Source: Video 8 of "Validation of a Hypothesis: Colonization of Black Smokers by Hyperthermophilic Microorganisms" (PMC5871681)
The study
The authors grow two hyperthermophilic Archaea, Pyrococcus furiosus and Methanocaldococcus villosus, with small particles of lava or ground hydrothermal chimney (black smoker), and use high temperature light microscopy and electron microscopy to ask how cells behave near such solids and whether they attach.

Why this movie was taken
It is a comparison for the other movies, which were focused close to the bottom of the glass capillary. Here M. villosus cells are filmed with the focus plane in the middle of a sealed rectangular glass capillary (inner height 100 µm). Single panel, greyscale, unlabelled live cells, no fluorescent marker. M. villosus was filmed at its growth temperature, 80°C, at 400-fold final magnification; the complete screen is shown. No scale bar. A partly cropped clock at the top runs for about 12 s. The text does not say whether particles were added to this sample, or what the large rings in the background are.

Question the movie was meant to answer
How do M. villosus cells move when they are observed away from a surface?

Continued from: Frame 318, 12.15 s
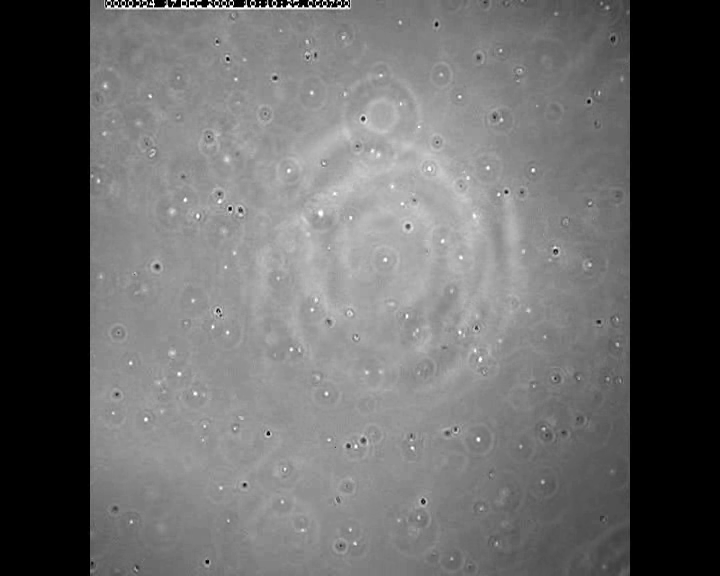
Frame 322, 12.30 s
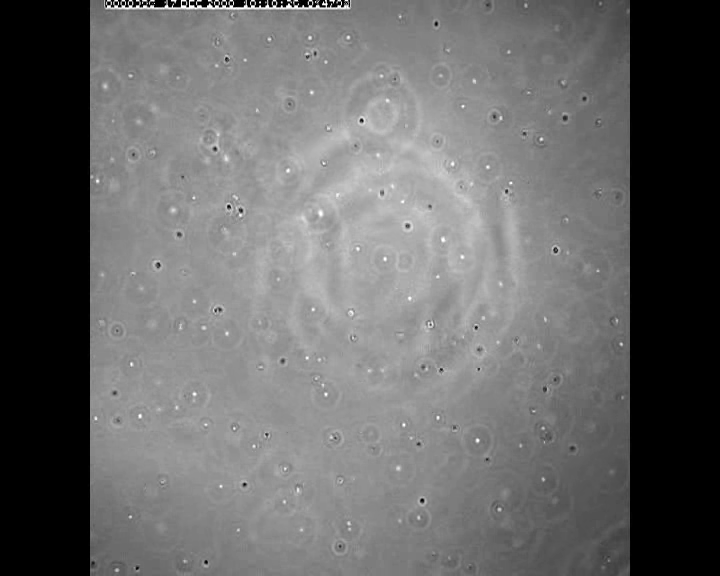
Mid-depth swimmers hold their headings over several consecutive sightings here, as steady archaellar thrust should produce. One bright cell moves almost straight in three nearly equal steps, about seven spot widths in 0.11 s, quicker than a typical swimmer in this movie though well short of the fastest. A second curves towards its path and comes within about two to three spot widths, after which neither can be identified with confidence. Two others run on different headings for the full 0.15 s, covering about four to six spot widths. Their last steps both lengthen sharply, so uneven video timing is likelier than simultaneous acceleration.

A small bright cell crosses a fixed dark one and emerges on its other side, staying close. This may be brief contact or a pass at another depth; no bond is shown.

Overall, mid-depth swimming consists of straight or gently turning runs beside slow wanderers, without growing clusters. Because most swimmers move only a few spot widths per frame, their paths can be followed, and abrupt reversals are at most rare among them.

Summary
*M. villosus* cells swim by rotating archaella with an ATP-driven motor; earlier work showed that the same filaments also attach cells to surfaces and to each other. At mid-depth, swimmers coexist with slow wanderers throughout the 12 s. Swimmers cross the plane on headings spread evenly in all directions, which rules out a dominant bulk flow and points to active thrust. Runs that can be followed frame to frame are nearly straight: the end-to-end distance is typically about 96% of the path. The typical pace is about 45 spot widths per second and the fastest clear run, ending near 3.1 s, covers about 30 spot widths in 0.27 s while changing from dark to bright, as expected of a cell also crossing depth. Slow cells spread by about what diffusion would give. Close pairs separate by 4.60 and 7.28 s, swimmers pass slow cells without visibly dragging them, and no cluster grows. The cells remain dispersed from first frame to last, as expected if encounters rarely lead to capture, though many are probably crossings at different depths.

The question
The movie answers this well for cells in view. Away from a surface, swimmers make straight or smoothly curved runs on independent headings, often through depth. The best evidence is the straight runs ending near 0.7, 3.1, 5.0 and 10.7 s, with gentle bending elsewhere; one slow cell nearly turns back along an arc by 3.64 s. Apparent abrupt reversals are only slightly commoner than chance crossings of different cells, and the ones examined closely were either two cells passing or unclear, so zigzags are at most rare. This fits the idea that zigzags belong near surfaces, but the movie alone includes no near-surface comparison. Reversals shorter than about three frames, or outside focus, could be missed. Without a scale bar, true speed can't be given directly. If the slow spots are free cells 1–2 µm wide at 80°C, their diffusion suggests roughly 100–150 µm per second for a typical swimmer and about 250–400 for the fastest, the latter in the range expected of a species reported close to 500 body lengths per second (PMC3709152).

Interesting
First, some spots remain in view from 0 to 12.30 s, yet none is truly fixed: all creep in unrelated directions, and their spread grows with time as free diffusion predicts. They are therefore probably idle or dead cells, or suspended particles, rather than bodies held on glass. I am fairly sure of the diffusion and unsure which they are. A viability stain, or renewed H2 to see whether they start swimming, would tell.

Second, traced swimmers alone differ almost fourfold in speed, and more if slow directed cells are counted. Cells may differ in energy supply, archaella number or tilt out of the plane. The spread is convincing, its cause unknown. Three-dimensional high-speed tracking and electron microscopy could test this.

Third, runs bend smoothly, typically by about 80° per second. Off-centre archaellar thrust could steer them, but rotational diffusion of a body this small might suffice, so confidence is low. Comparing long tracks with the turning expected from diffusion, in live and motor-inhibited cells, would test it.

